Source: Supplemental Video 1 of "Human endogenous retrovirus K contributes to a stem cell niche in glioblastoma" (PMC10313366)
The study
The authors examine the human endogenous retrovirus HERV-K (HML-2) in glioblastoma, using patient samples, patient-derived neurospheres, mouse xenografts and astrocytes derived from human CD34+ neural stem cells, and test what changing HML-2 expression does to the cells.

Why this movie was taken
It belongs to the experiments in which neural stem cell-derived astrocytes were transfected with an HML-2 consensus-sequence plasmid or a control plasmid and kept in 3D culture in low-adhesive vessels. The image is monochrome transmitted light with no fluorescent marker. Two separate cultures are shown side by side; they are presumably control and HML-2, but no label says which is which, so this is unsure. Printed text gives 10x, 37 °C and 5% CO2, with left beacon 8 of 8 and right beacon 1 of 8. The clock runs from about 0 to 66 h (intervals 1 to 45 of 49, about 1.5 h apart); the caption says 72 h. Many frames are repeats. No scale bar. The square outlines and dark diagonals are not explained.

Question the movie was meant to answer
Does HML-2 expression affect the shape of 3D astrocyte cultures or the behaviour of their cells over about three days?

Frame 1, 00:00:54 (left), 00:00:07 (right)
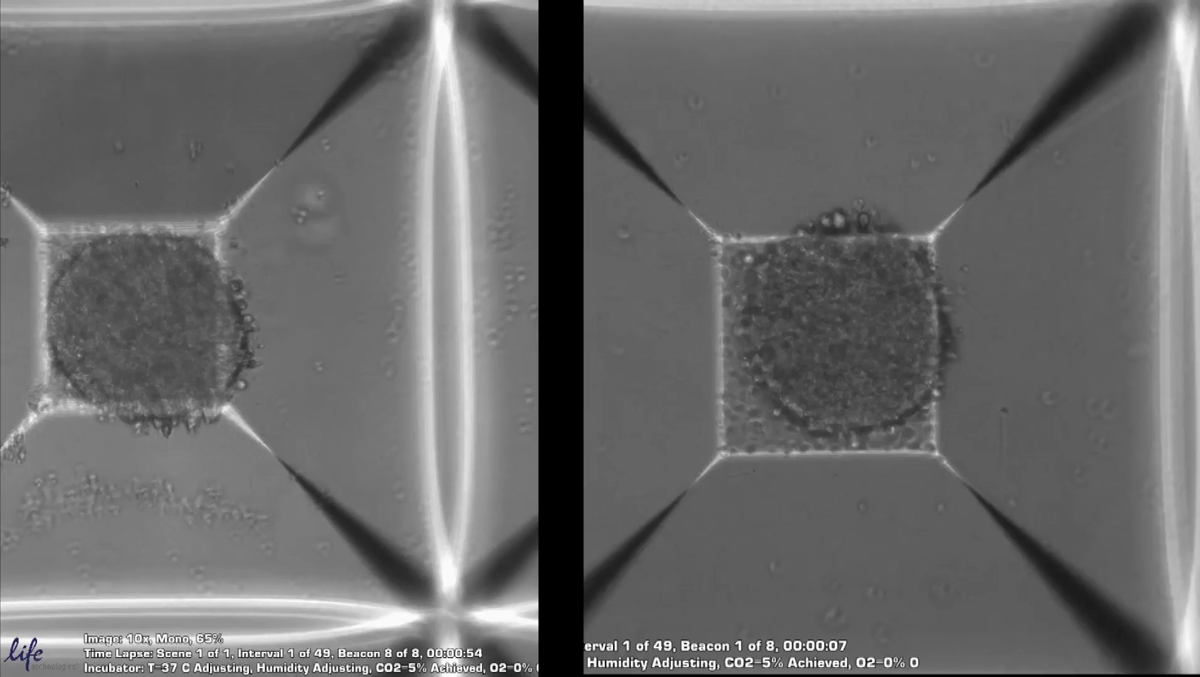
Astrocytes derived from human neural stem cells have gathered into one multicellular mass in each of two separate cultures. On a low-adhesive surface, cells get little grip on the substrate and hold mainly to each other. In other 3D cultures, cadherins join neighbours and actomyosin tension then rounds and compacts the aggregate. The square floors and dark diagonals are probably the bases and sloping edges of pyramid-shaped microwells that funnel cells together.

The experiment asks whether HML-2, an endogenous retrovirus normally largely silenced in differentiated cells, changes this balance. Other work links HML-2 expression, including its Env protein, to stem-like states, so altered adhesion, motility, growth or survival could each reshape the mass. Which culture carries HML-2 is not labelled.

At the start, aggregation is already well advanced in both: each mass is dense enough to block much of the light, suggesting several cell layers, and has a roughly round outline. Incorporation is incomplete, since rounded cells fringe both masses. In the left culture, many single cells also lie scattered on the surrounding slopes; in the right, loose cells cover the floor beside the mass and few lie beyond. These starting differences may reflect seeding, and shape alone cannot show whether the loose cells are alive.

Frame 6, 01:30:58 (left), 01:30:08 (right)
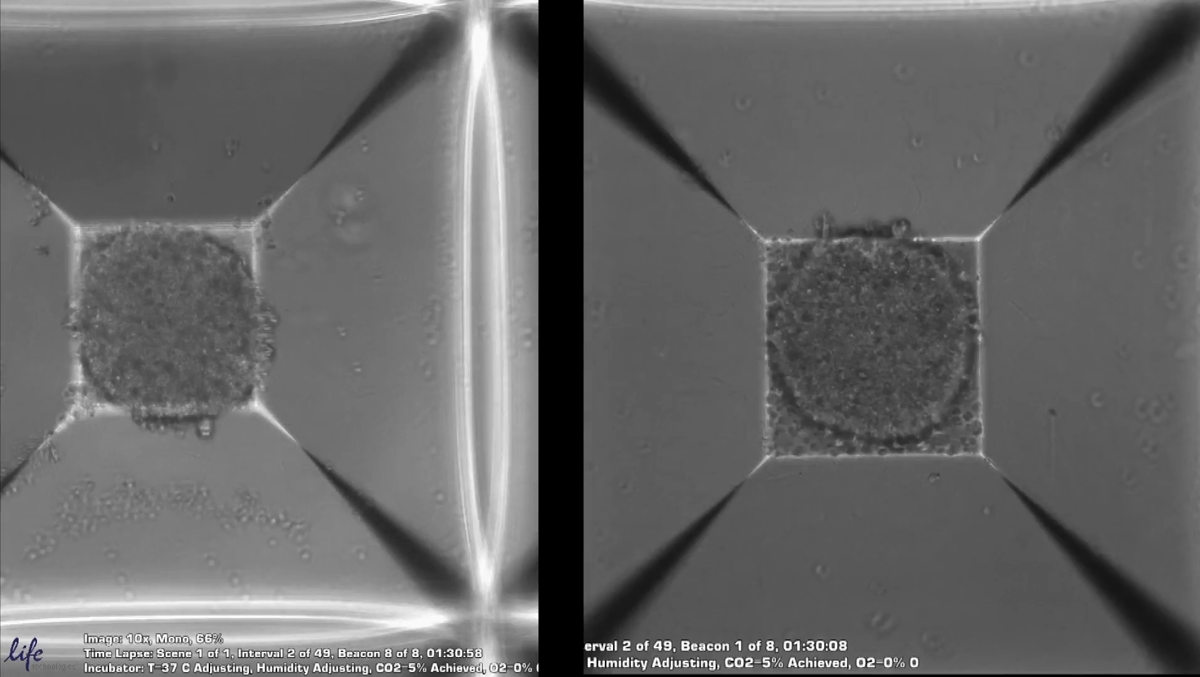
Both astrocyte masses have settled more squarely into the bottoms of their wells while staying whole. In the right culture, the mass no longer overhangs the floor's side edge and projects less over its upper edge. In the left, the mass has drawn back from the edge it overlapped and now follows the square floor more closely. A cohesive aggregate sliding down the slopes under gravity would explain this, and fits weak attachment to the substrate.

The fringes are also thinner, with a few rounded cells still on the rim. Those cells may have joined the mass, been carried in with it, or dropped to another level. Each mass looks only slightly narrower, so contractile compaction is possible, but a focus change could also shift the edge.

Loose cells persist on the right floor, and the left culture's band of single cells has hardly moved relative to its well. Recruitment from these outlying cells is therefore slow so far, and both cultures behave alike.

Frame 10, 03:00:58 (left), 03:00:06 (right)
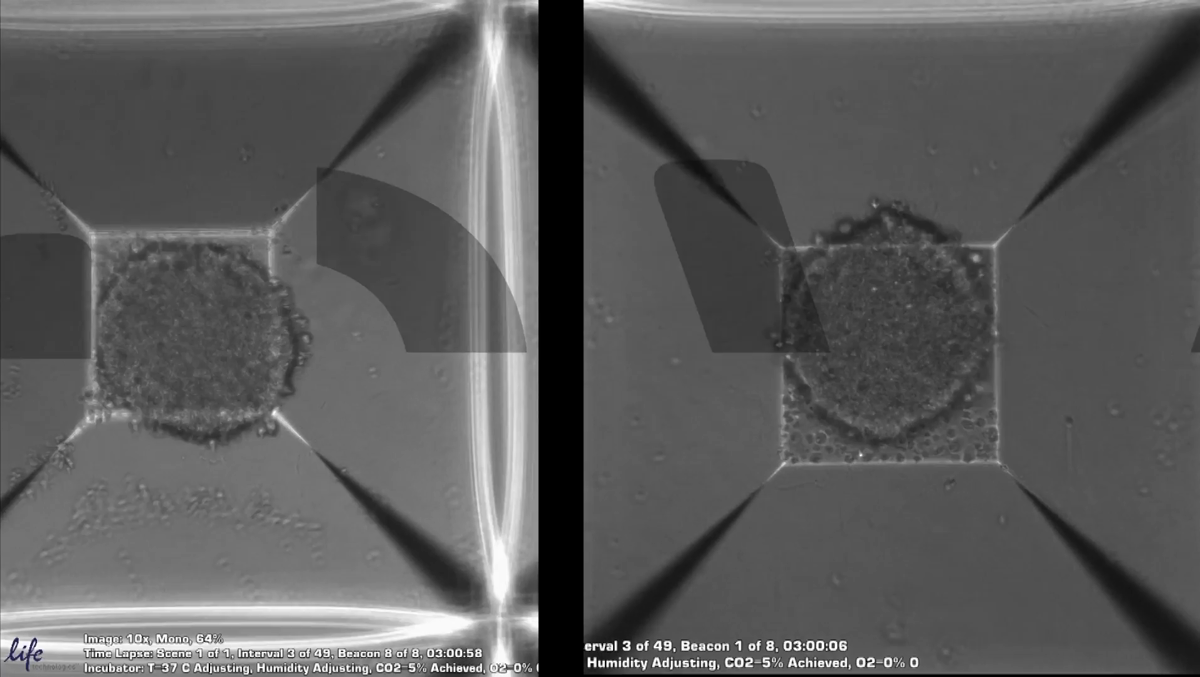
Both astrocyte masses have shifted as whole units, so their cells hold to each other more firmly than to the floor. The left mass now overhangs two adjacent floor edges and has cleared the opposite edge. The right mass projects much further over the upper edge, exposing more floor behind it. This weakens my earlier idea of steady settling under gravity: the masses sit loosely and can ride back up the slopes. Fluid motion or handling could do this, as could uneven pulling by cells at the rim, and one interval cannot separate them.

The uncovered right floor carries many separate rounded cells that stayed behind, so they are not firmly joined to the mass. The left culture's outlying cells have also kept their places. Ragged fringes are prominent again, so the earlier thinning was probably not lasting incorporation. The left mass looks rounder, and the right slightly drawn out toward its overhang, but neither is clearly smaller, so compaction remains unproven.

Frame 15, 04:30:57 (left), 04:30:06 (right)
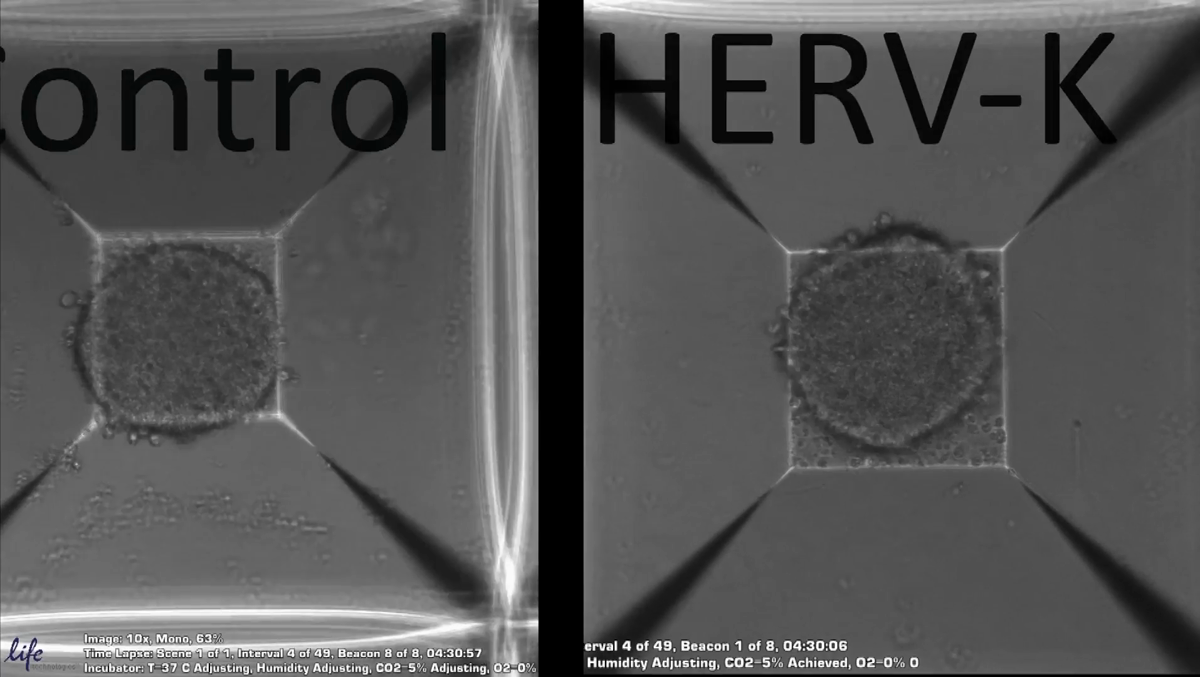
The labels now identify the left culture as control and the right as HERV-K, settling the assignment I had called unknown. Both astrocyte masses remain cohesive and mobile over the floor. The control mass has reversed its sideways shift: it has cleared the edge it overhung and now overlaps the opposite one. A reversal within one interval favours passive rocking or sliding over directed crawling, although uneven pulling at its rim is still possible.

The HERV-K mass has moved less. Its pointed overhang has shortened, giving a rounder outline with a smoother rim. Rim cells pulling together under cortical tension could do this, as could a slight tilt or roll of the mass. Rounded cells still cling to both rims, lie on the HERV-K floor and form the control's outlying band, so incorporation remains incomplete. Neither mass has clearly shrunk. The HERV-K panel is simply printed about 1.15 times larger, so the two floors are nearly the same real size and each mass can be judged against its floor: both are a little over one floor width across. At 4.5 h no difference can be credited to HML-2.

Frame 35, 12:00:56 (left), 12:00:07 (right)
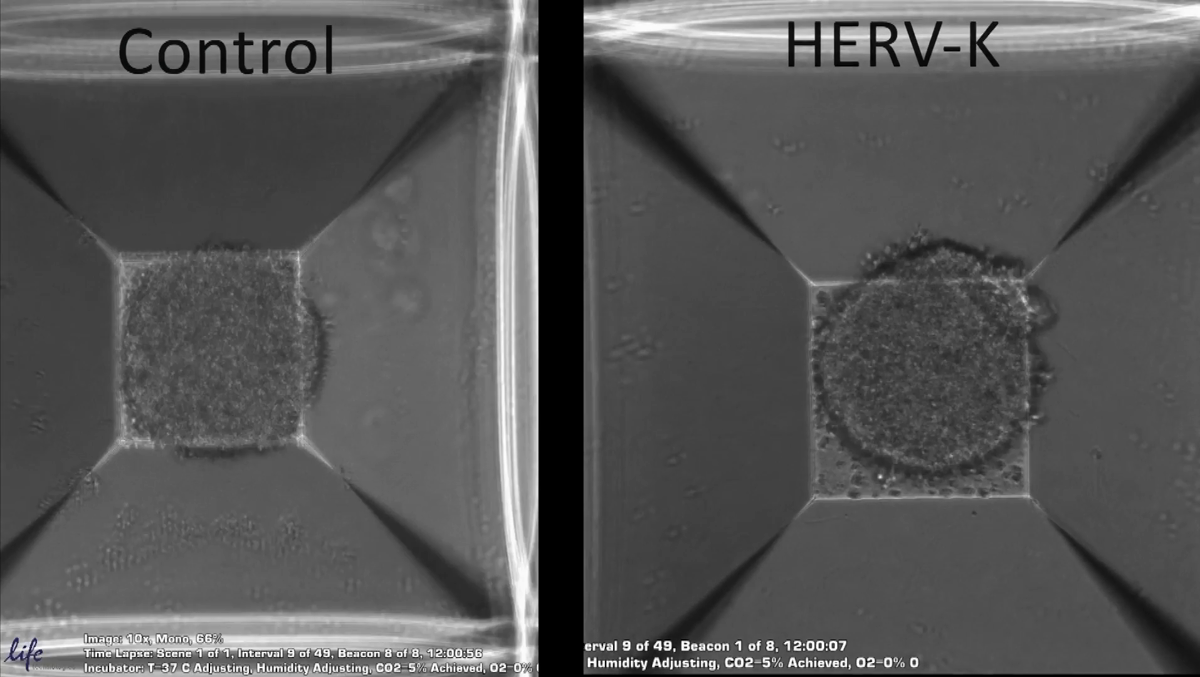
The two aggregates begin to differ at their edges while both cores stay dense and cohesive. The control astrocyte mass swings back across the floor by 6 h and then keeps overlapping that same side, but it also rides up over the upper edge at 9 and 10.5 h and is back over the lower edge by 12 h. It is therefore still shifting freely as a unit, as a loosely resting body would. Its large rounded rim cells became fewer, leaving a finer, low fringe, so cells may be joining the surface layer; softer focus at 12 h could hide some. Its outlying band stays put.

The HERV-K mass keeps a round core, but its overhang broadens into a lobed, ragged crescent, and by 12 h a small knob appears near the adjacent corner. Rim cells may be loosening, dividing or pushing outward as a group, or detached cells may be clumping there. The sloping wall could also bend the image where the mass crosses the floor edge. Separate cells remain on the floor.

This is the first hint that HML-2 might alter surface cohesion or motility, but the mass also moved, and it is one aggregate per condition.

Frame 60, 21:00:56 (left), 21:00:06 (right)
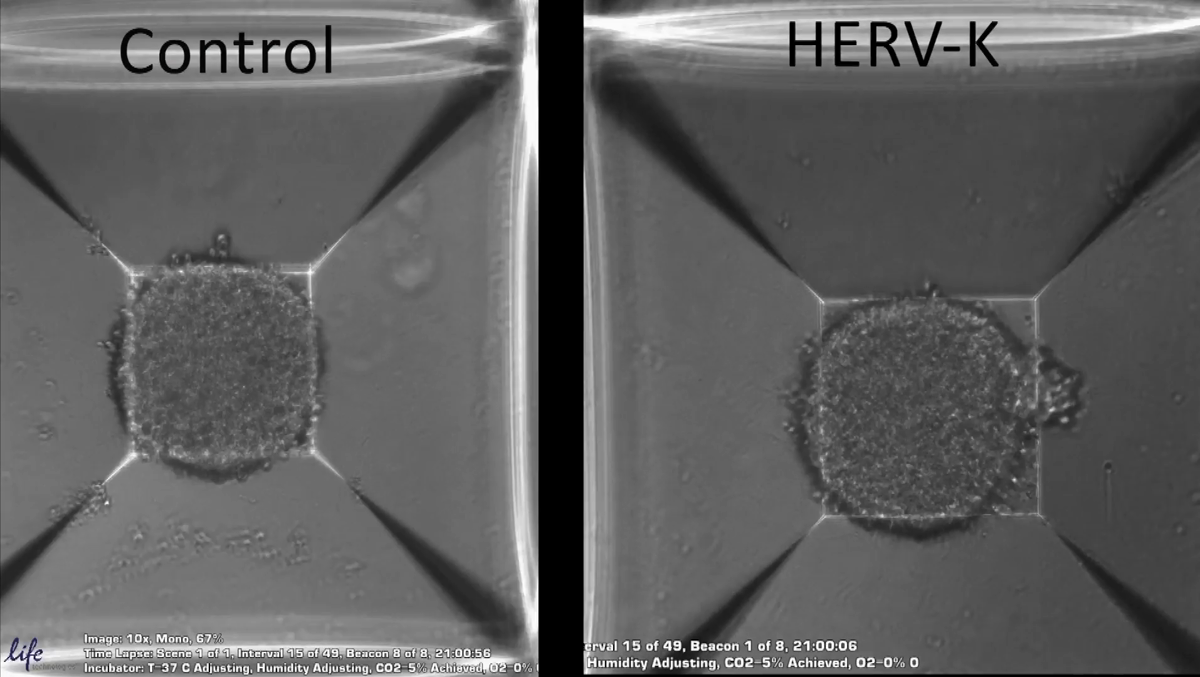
The HERV-K astrocytes now form a lasting side cluster on an otherwise rounded, cohesive mass. The small knob seen at 12 h enlarged by 16.5 h and stayed on the same flank while the aggregate shifted, so its cells are probably joined to the mass. By 21 h the main body has drawn toward the opposite side, leaving the cluster over the floor edge with a narrower-looking connection. Loose cells adhering as a clump, local division or outward migration could produce it; weak coupling to the main surface would keep it from being absorbed. The broad crescent flattened as the mass moved, so it was probably not stable outgrowth.

The control aggregate keeps a compact outline with only a few rounded cells projecting, and still shifts back and forth. It also widens, from about 1.14 to 1.25 floor widths between 12 and 21 h, while the HERV-K core is near 1.15. Growth by division or cell enlargement would do this, as would flattening. The control's outlying cells now look more clumped, perhaps through cell-cell adhesion or fluid displacement. The persistent cluster is the clearer difference so far, but chance attachment in this one HERV-K aggregate could explain it.

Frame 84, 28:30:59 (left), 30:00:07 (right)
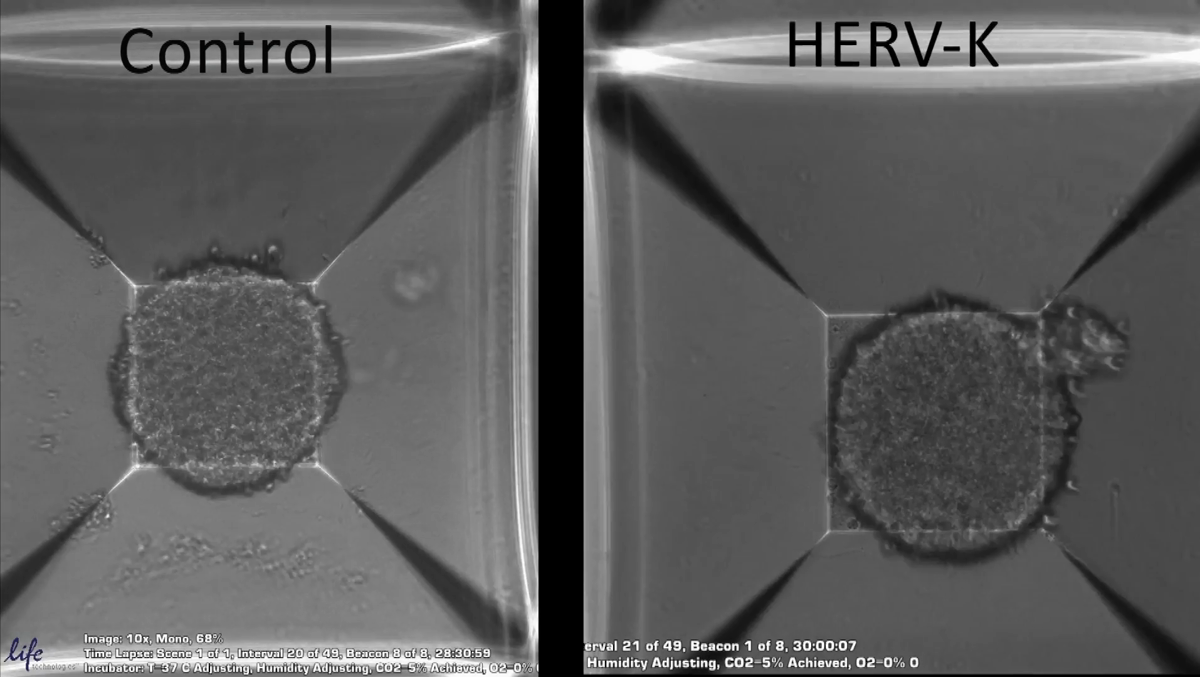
The HERV-K astrocytes enlarge their side cluster, mostly between 21 and about 25 h, after which it keeps a similar size. It stays a loose, grape-like group of distinct rounded cells beside the tightly packed main body. The cluster keeps contact as the aggregate shifts, which strengthens the view that it is attached. It moves along the flank, most clearly toward the upper floor corner by 28.5 h and remaining there at 30 h. The mass may be rotating with it, or its cells may be sliding over the surface. Recruited loose cells, division or cells leaving the main body could all feed the cluster, and part of the early gain may be cells uncovered as the mass moved. Its failure to merge suggests weaker or different adhesion from the core, though dying cells shed in a clump could look similar.

Both cores keep widening: the HERV-K core goes from about 1.15 to 1.22 floor widths, the control from about 1.25 to 1.30, in well-focused views. The masses are therefore growing or flattening in both conditions. The control again crosses its floor but stays rounded, with only small rim buds and no comparable cluster. Its outlying clumps remain unrecruited.

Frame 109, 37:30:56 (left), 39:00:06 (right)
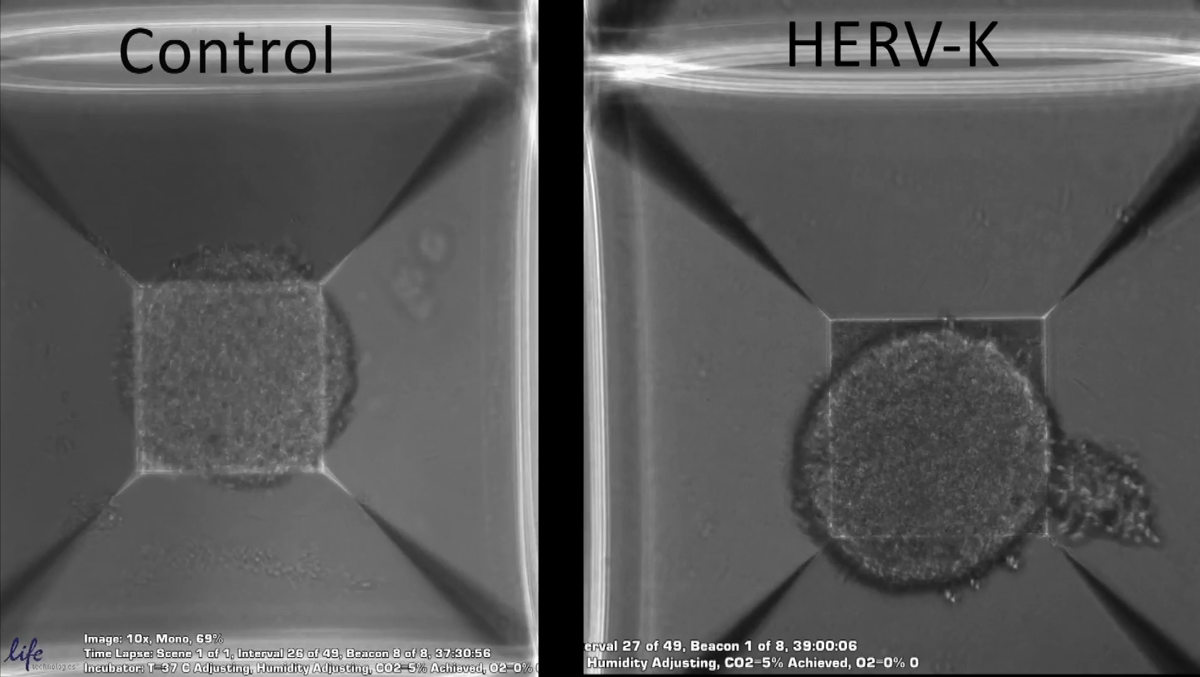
The HERV-K astrocytes reshape their side cluster into a longer, tapered projection while the main body stays compact and nearly round. From 30 to 39 h the cluster passes from the upper corner down the same flank, joined by a narrow neck at first. It lengthens most clearly by 37.5 h, then meets the body across a broader base at 39 h. Staying attached through this shift argues against loose debris. In the last interval the core's own surface pattern appears to turn about 20°, close to the cluster's swing, so rotation of the whole aggregate is the best explanation for its travel. The longer shape could reflect cells rearranging or dividing, added loose cells, or a turn that shows the cluster from its side. The cluster still has not rounded into the core.

As the HERV-K mass slides down, it bares the upper floor, where few of the loose cells seen there at 12 h remain. They have probably been swept into the mass or its cluster. The core also widens, from about 1.22 to 1.28 floor widths.

The control remains one mass without a comparable projection and is also wider, about 1.34 floor widths at 36 h, so growth or flattening is shared. Its outlying clumps stay put. Softer focus at 37.5 h makes its apparent loss of rim buds unreliable.

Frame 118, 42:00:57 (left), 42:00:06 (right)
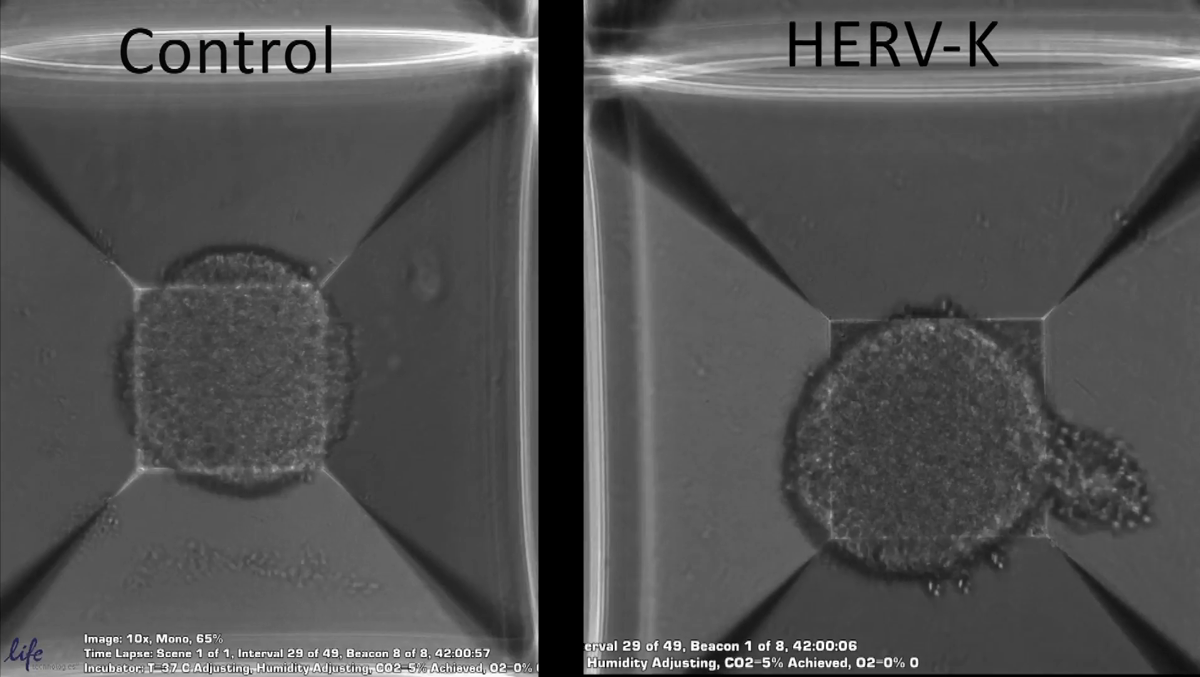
The HERV-K astrocytes keep their side cluster mechanically tied to the main body without absorbing it. The aggregate slides away from the cluster's side by 40.5 h, then partly back while moving up the floor by 42 h, and the cluster travels with it both ways. That is the best evidence so far for real cell-cell attachment. Yet the cluster remains a tapered group of distinct rounded cells, set off by notches where it meets the body, so the broader base at 39 h was not the start of fusion. Adhesion or contractility probably differs between the two groups, though a clump of dying cells held on by a few contacts could look alike. The cluster shows no clear growth, and small buds persist on the lower rim.

The control stays compact, and sharper focus at 42 h shows only a low, scalloped fringe. Its outline is as broad as before, so blur does not explain the widening, though growth and flattening remain indistinguishable. Its outlying band is still unrecruited.

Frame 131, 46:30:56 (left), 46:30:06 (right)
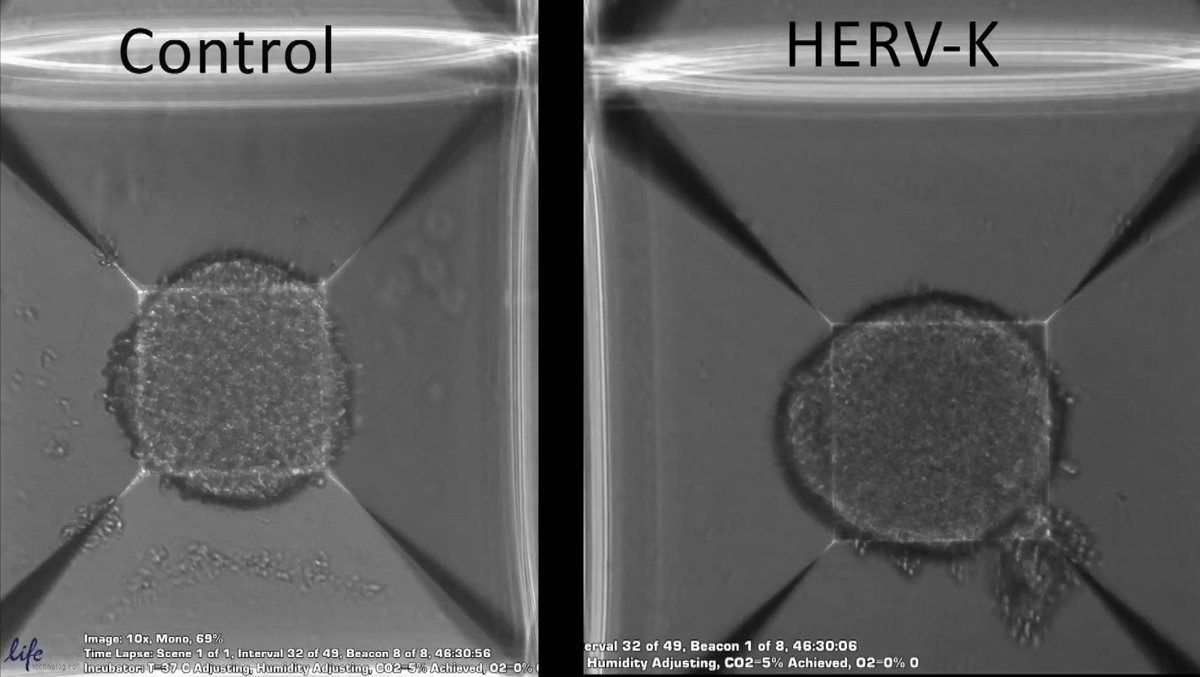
The HERV-K aggregate turns as one body, carrying its side cluster around the well. By 43.5 h the core has slid back up until it overhangs the upper floor edge, and the cluster has swung from the flank to the lower floor corner. The small buds on the lower rim shift round in the same sense, and the core's own surface pattern appears to turn by about 20°, matching the cluster. That shared movement favours rotation over cluster cells sliding along the surface, and supports attachment by cell-cell contacts. It is again compatible with passive rolling of a loosely resting mass.

At 45 h the cluster appears as two lobes on either side of the corner seam; by 46.5 h the larger lies on the lower slope. The clump may be bending or splitting over the seam, but two slopes refracting one clump differently could also divide its image. Its rounded cells remain distinct from the dense core, so fusion is still not evident.

The control stays compact, with a slightly coarser fringe at 46.5 h. Loose cells now visible on its neighbouring slopes look sharper after a probable focus change, so I would not call them newly shed. None has visibly built a comparable attached cluster.

